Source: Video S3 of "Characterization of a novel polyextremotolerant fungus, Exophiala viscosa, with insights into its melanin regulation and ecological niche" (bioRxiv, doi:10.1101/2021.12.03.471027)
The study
The authors describe two strains of a black yeast, Exophiala viscosa JF 03-3F ("Goopy") and JF 03-4F ("Slimy"), isolated from a biological soil crust in British Columbia, Canada. They examine their genomes, growth, stress responses and melanin production.

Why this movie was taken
It appears to belong to the time-lapse experiments on budding patterns. Cells grown for 5 days in liquid malt extract medium (MEA) were diluted, placed under an MEA agar slab on a slide and sealed with VALAP, with needle holes for gas exchange. They were left to settle for 2 h, then imaged on an inverted EVOS fl microscope with a 40x objective. The methods give one image every 30 min for 72 h, but the frame count does not match this, so the exact timing of this file is unsure. Single greyscale panel, no fluorescent marker, no clock. Scale bar 100 µm. Which of the two wild-type strains is shown is unsure.

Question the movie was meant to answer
Where do new buds form on the cells, what shape do the cells take, and how are they arranged as they multiply?

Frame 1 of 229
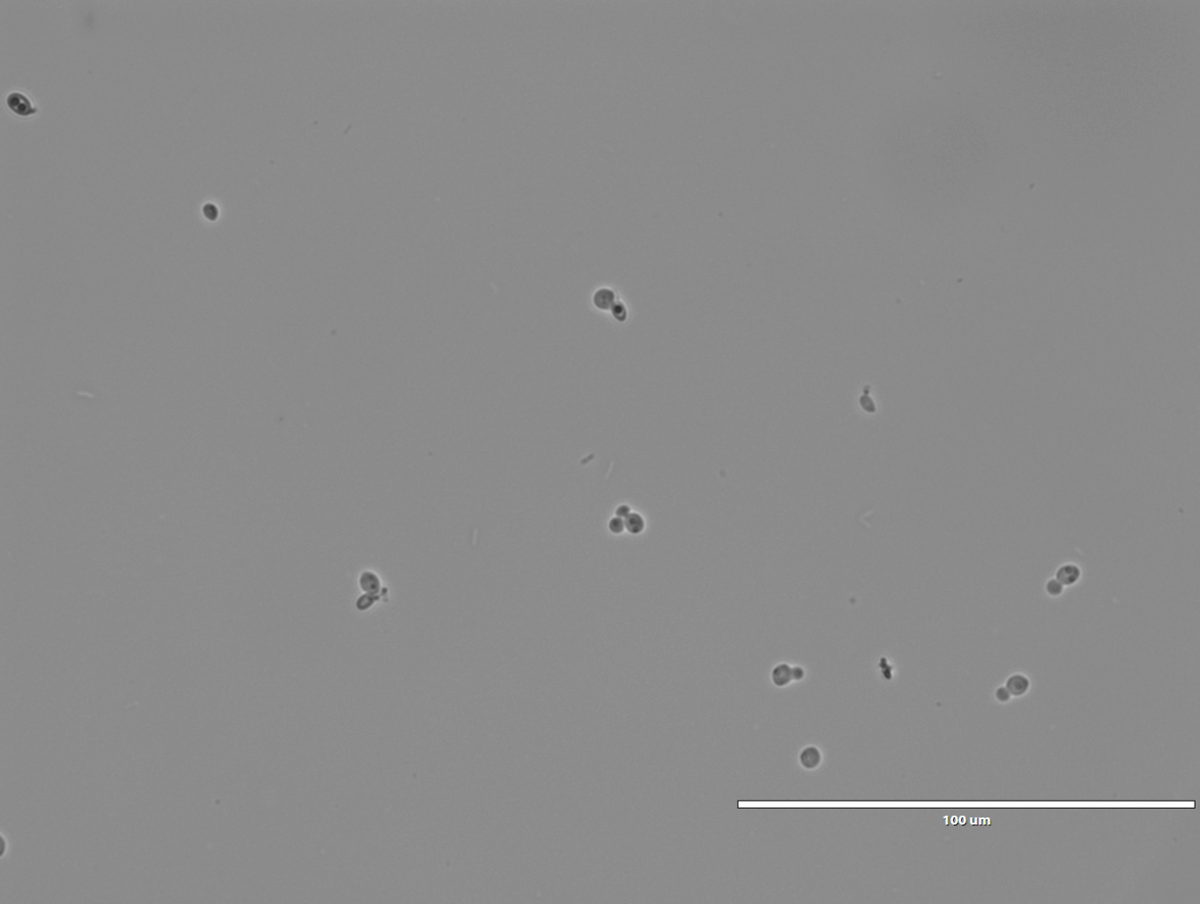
Exophiala viscosa is a black yeast that multiplies by budding. In budding fungi generally, polarity proteins of the Cdc42 family mark a spot on the cortex, actin carries secretory vesicles there, and the wall is loosened and rebuilt locally so that turgor pushes out a daughter, which takes a nucleus before a septum closes the neck. Where that spot is chosen, at a pole, beside an old scar or anywhere on the surface, sets how the colony is arranged, and that is what the movie probes. The wall also holds melanin, but with no marker here the contrast comes mainly from refraction and cell density, so darkness alone does not report pigment.

The population is sparse, with about a dozen isolated cells or small groups, leaving room to follow separate lineages. Most cells are round to oval and about 4–5 µm across, and several carry one smaller, rounder partner, probably a bud begun in the liquid culture or during settling. One large cell sits with two smaller ones, which suggests it has budded at more than one site, although a still frame cannot exclude cells that merely touch. A few small, dark, irregular bodies may be dead or dormant cells. No hyphae are visible. Faint rods between the yeasts are of unknown identity, possibly bacteria or debris.

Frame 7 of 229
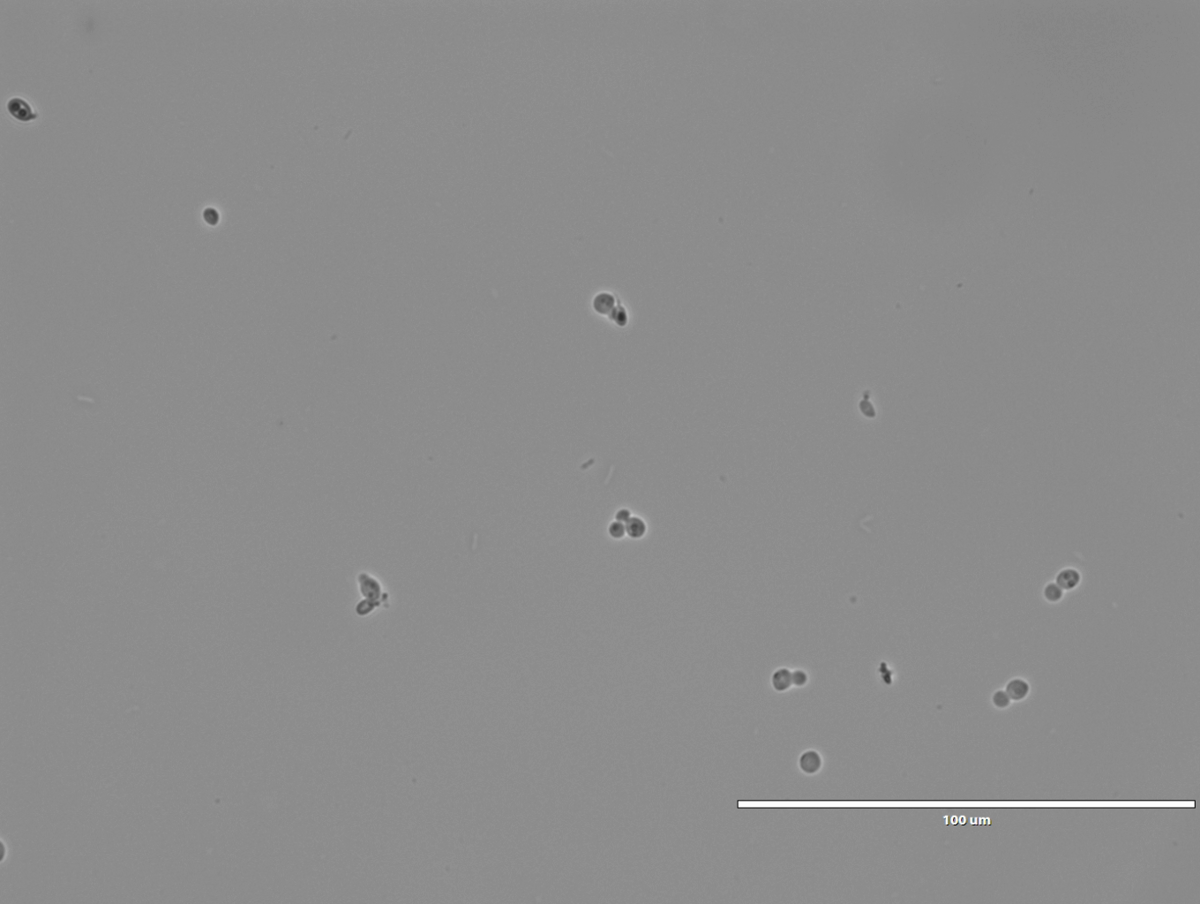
The budding cells have resumed growth on the agar without an obvious long lag. In the pairs at lower right, the smaller partners enlarge from roughly 3 to nearly 4 µm across while their larger partners hardly change size. This strengthens the earlier reading that they are attached buds: new wall and membrane are probably being delivered mainly to the daughter, with turgor expanding it. These buds stay nearly spherical, which suggests that growth has spread around the bud surface rather than staying at the tip, as it would in a hypha.

In the irregular group left of centre, the larger cell now has a small lobe at the end facing away from its oval neighbour. This is probably a new bud at the distal pole, but it is clear only at the end of the interval, so a change in cell orientation remains possible. A small wedge also appears between the round cell and the dark body beside it, above the trio, perhaps another daughter starting.

Neither of the two lone round cells has budded, and the trio and the isolated dark bodies change little, so the population is not synchronous.

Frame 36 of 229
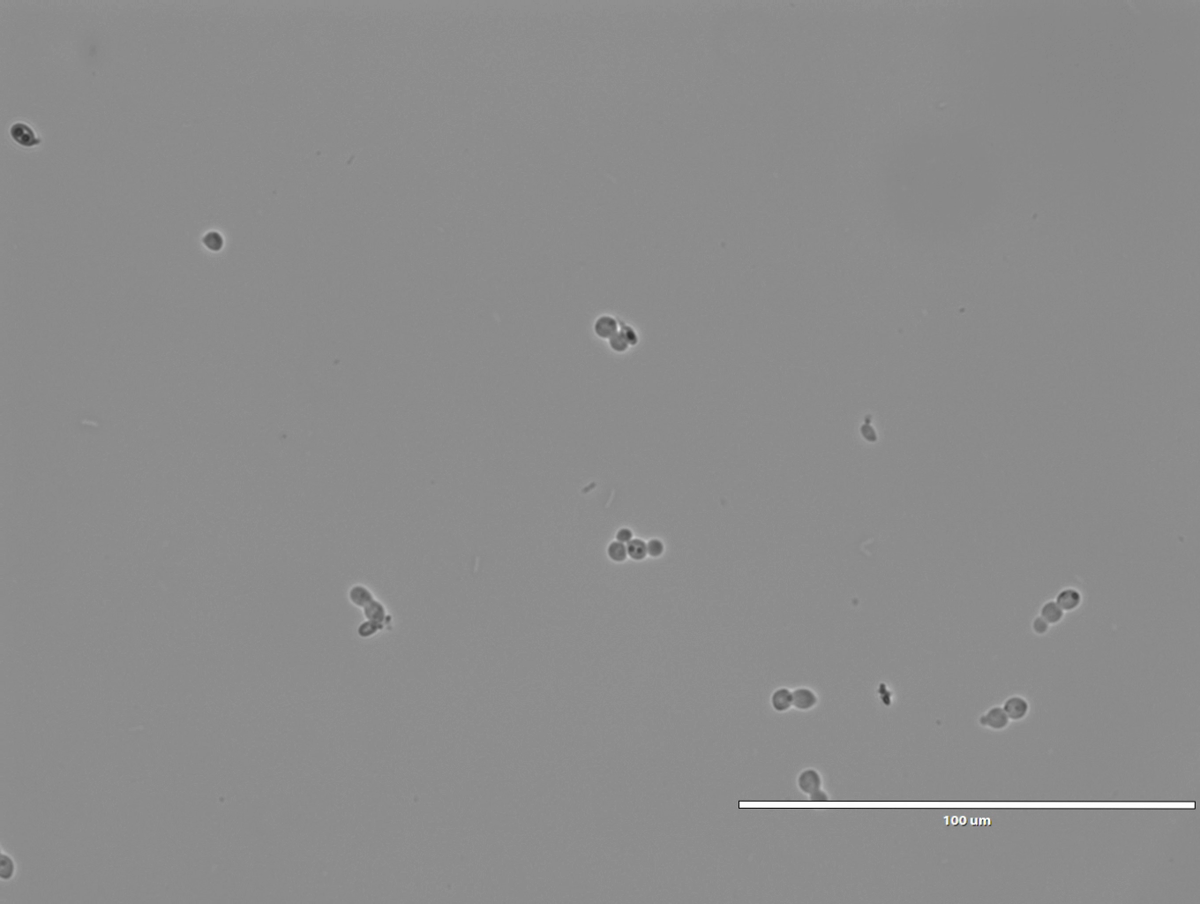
Budding is now under way in most of the round cells, and new buds mainly form at the pole opposite the existing partner. In the two rightmost pairs, the daughters first enlarge to nearly their mothers' size and then bud at their far ends, making short chains. The third pair's daughter tapers at the same end, probably the start of a bud. None of these mothers has visibly rebudded. In *Saccharomyces*, daughters usually lag behind mothers (PMC2756959), so these older cells may be slower to re-enter the cycle after the 5-day culture, but that is a guess.

The trio's large cell, however, does bud, opposite its two partners: a pointed outgrowth rounds up into a sphere, as expected if polarized growth gives way to growth over the whole surface. Its sharper dark inclusions could be vacuoles or lipid stores. The irregular group's lobe is now clearly a distal bud, and the wedge beside the upper dark body fills out into a daughter, its parent unclear.

The lone round cell at the scale bar buds too. The other lone cell, smaller and darker, swells from about 3.4 to 4.0 µm and then tapers on one side, so it is alive and probably had to grow to a critical size before choosing a bud site. The isolated dark bodies remain inactive.

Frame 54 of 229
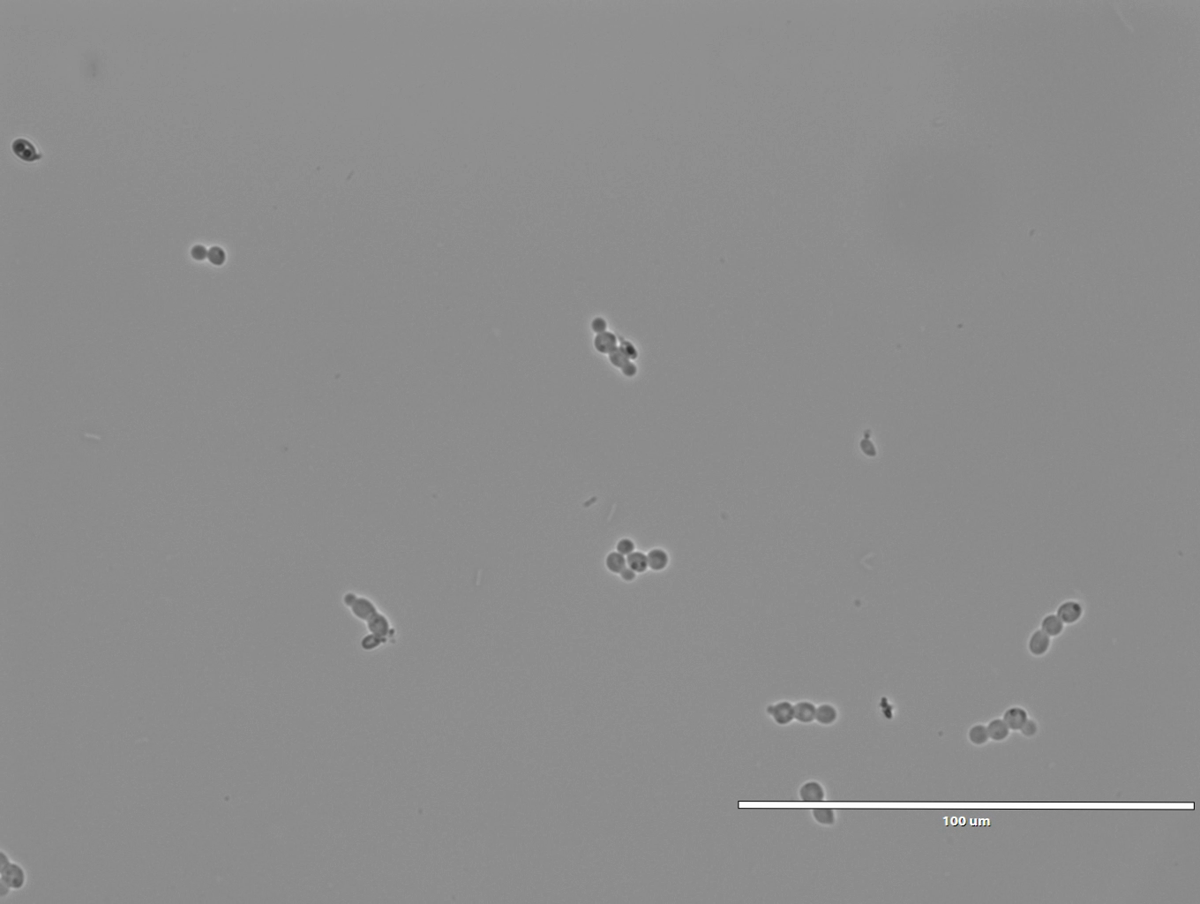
The mothers now re-enter the budding cycle, on the outer side of the cell but not always exactly opposite the first daughter. In the third pair, the daughter's tapered tip becomes a bud first, then the mother puts out a small bud at her outer end, giving a straight chain of four. One neighbouring mother buds slightly earlier, about 65° off the line through her daughter, which bends her chain; the rightmost mother has not rebudded. So daughters choose the distal pole, while mothers choose more freely. Diploid *Saccharomyces* shows a related contrast: its daughters bud distally and its mothers can use either pole (PMC3577668). The delay in these older cells looks like delay rather than arrest, its cause unknown.

Beside the upper dark body, both round cells bud outward at about the same time. The irregular group's distal bud has itself budded at its tip. The trio's left cell bulges and then buds into the cleft next to the large cell, well away from its own far pole, so placement is not strictly in line.

The small, dark lone cell's taper becomes its first bud, which swells, and the bud of the lone cell at the scale bar reaches nearly its mother's size. Daughters remain attached, probably through incomplete wall separation after division. Some elongate slightly, but no hyphae form, and the isolated dark bodies stay inactive.

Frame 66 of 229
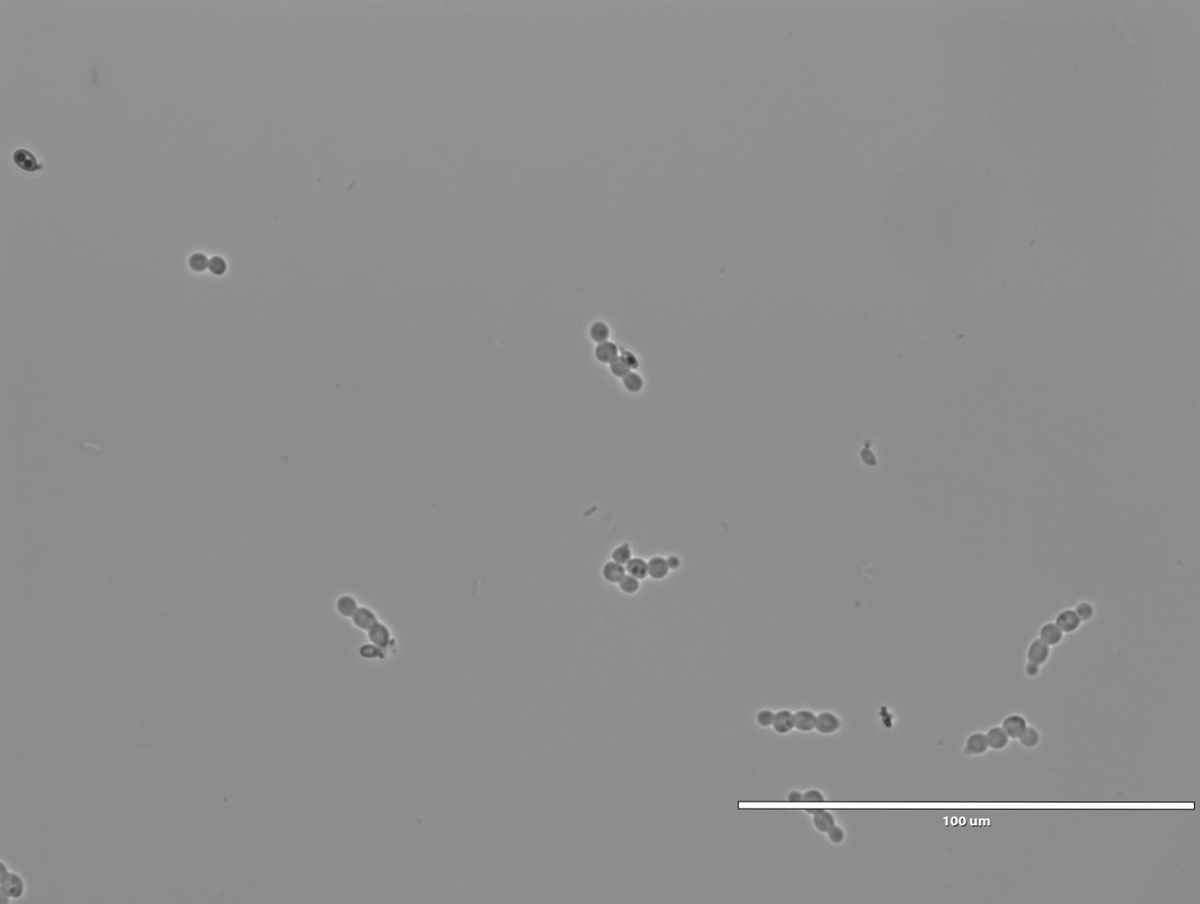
Growth stays largely at the chain ends, as filled-out daughters begin budding at their free poles. The rightmost mother, which had lagged, now buds at her outer end, and the cell at the other end of her chain follows, giving five cells in a row. The pair at the scale bar behaves differently. Its mother, seen to be a lone cell before her first bud, carries a second bud at the same time as her daughter carries her first, about 45° off the line between them. A long wait before rebudding is therefore not a rule for every mother; cells coming out of the old culture may start from different states.

The trio's outer cell also buds distally, while its upper cell and the end daughters of the other two chains become pointed, probably as polarized secretion starts the next buds. Buds already present, including both beside the upper dark body, swell into nearly full-sized spheres. Inner cells with a partner at each pole do not visibly rebud, perhaps because their poles are occupied or because they are still between cycles. The isolated dark bodies remain inactive, and no hyphae form.

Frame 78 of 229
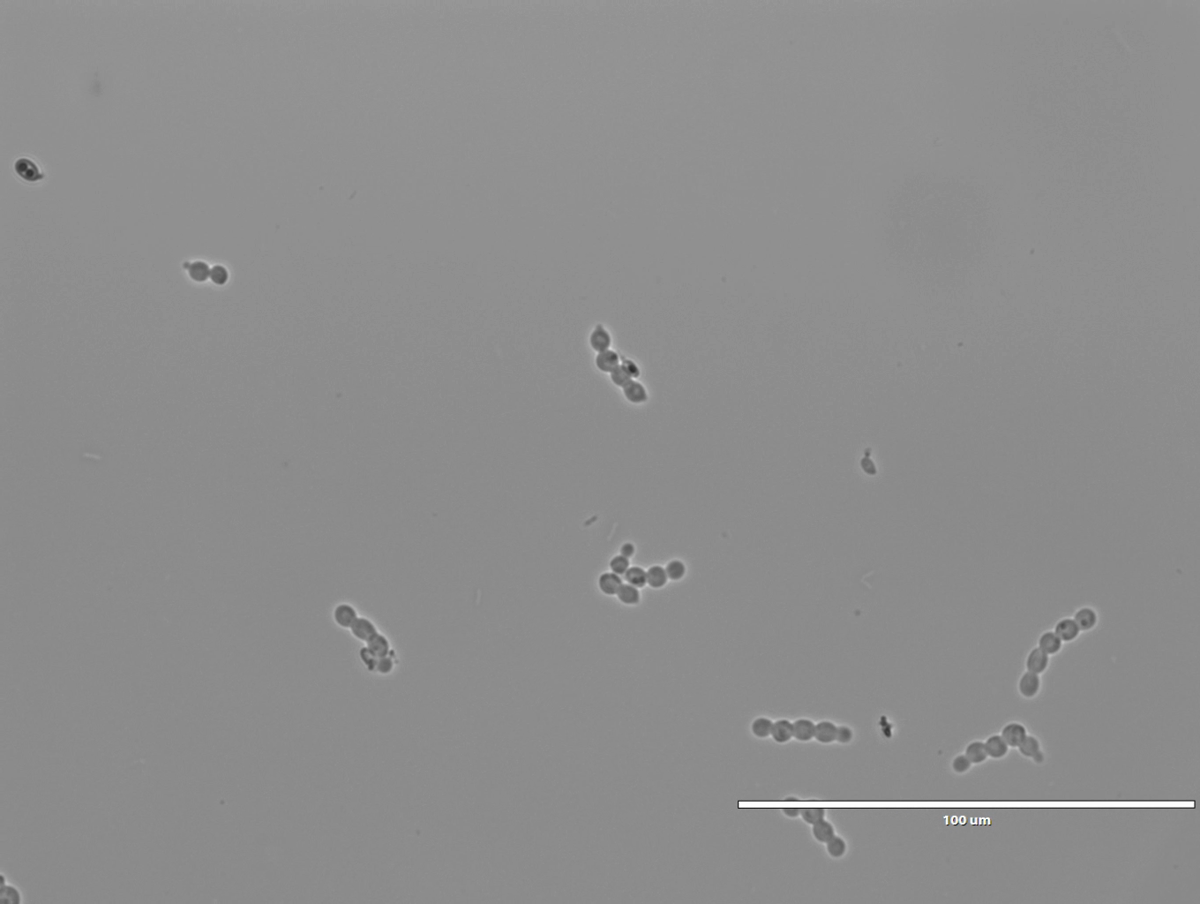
The chains keep lengthening from their free ends: the points seen earlier have become buds, supporting the view that tapering marks local wall growth before a bud appears. The straight chain's tapered cell buds first, together with the trio's upper cell and the outer daughter of the neighbouring chain. That chain's opposite end, the late-budding mother's daughter, tapers and buds several frames later, making six cells. The two end cells beside the upper dark body become pointed almost together, as expected of daughters born at about the same time, and a cell in the trio's cleft also sharpens.

Buds already present on the rightmost chain, the straight chain and the scale-bar group swell to nearly full size. The lone pair, now equal-sized, resumes budding at one outer pole. In the irregular group a new cell rounds up beside the small oval cell, which turns as if pushed; its parent is unclear.

Inner cells still do not visibly rebud, which favours occupied poles over a short pause, though some may simply cycle slowly. The isolated dark bodies remain inactive.

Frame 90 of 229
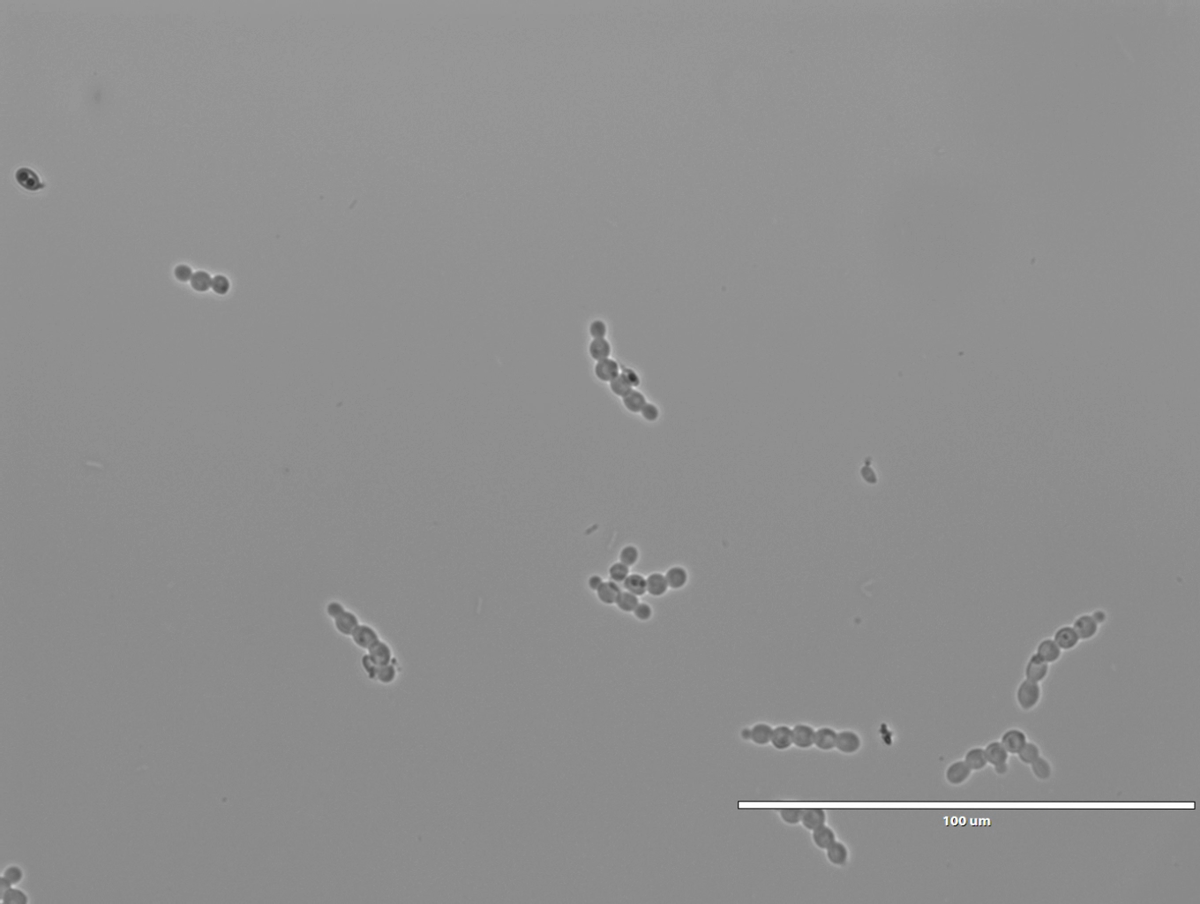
Inner cells can bud after all. In the six-cell chain, a cell with a neighbour at each pole tapers and then puts out a small bud from the middle of its flank, roughly 100° from either neighbour. This weakens my earlier view that occupied poles prevent rebudding: a delay followed by a new site fits better. Polarity proteins have probably assembled on free cortex well away from both necks, turning a chain into a branch. Dark patches near junctions in the rightmost chain and trio could be hidden buds or just inclusions.

End growth continues. Both pointed cells beside the upper dark body bud almost together, supporting similar timing in similarly aged cells. The cleft's sharpened cell buds early, and its parent, the trio's left cell, rebuds on its outer side at the same time. The irregular group's free end tapers, then buds; the straight and rightmost chains later bud at their lagging ends. Points become buds by the next image, six frames on, whereas filling out takes several images, as in the lone pair, now a row of three. The isolated dark bodies stay inactive, and no hyphae form.

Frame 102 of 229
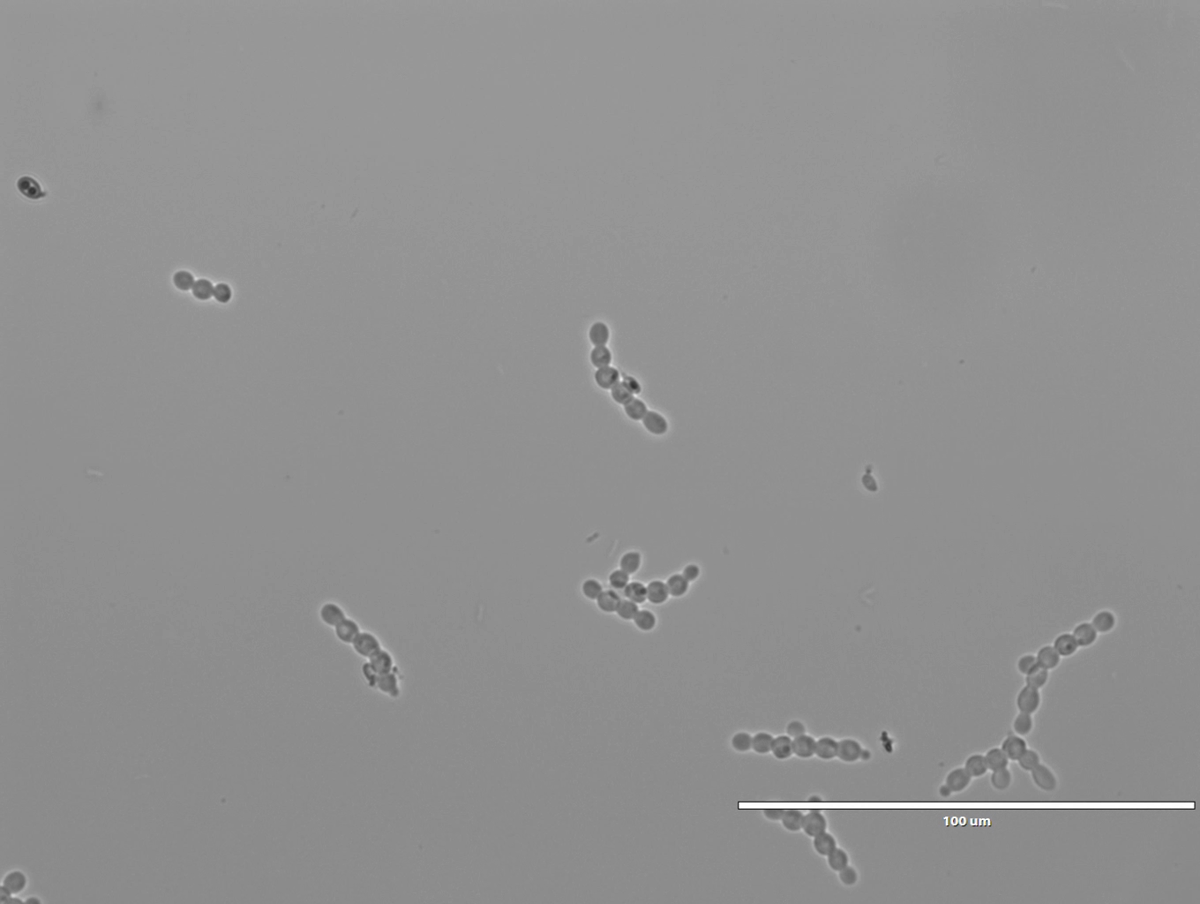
Inner cells now bud in several chains, so branching is a regular second step after the chains have grown from their ends. The straight chain puts out a bud early in the interval beside a mid-chain junction, and the rightmost chain shows one beside the junction where I noted a dark patch, which makes a hidden bud there more likely. The neighbouring chain's mid-flank bud swells towards full size. Two of these sites lie beside existing necks and one does not. Cortical cues left by earlier divisions may guide polarity in the first two, but they cannot be the only rule, and crowding could contribute.

The ends keep growing. The rightmost chain, the trio's longest arm and the scale-bar group bud terminally early; the straight and neighbouring chains follow later at their lagging ends. The rightmost chain's new lower cell grows against the neighbouring chain, so their union is contact, not kinship. Both end cells beside the upper dark body swell into ovals without rebudding, and the lone row remains at three cells. No hyphae form.

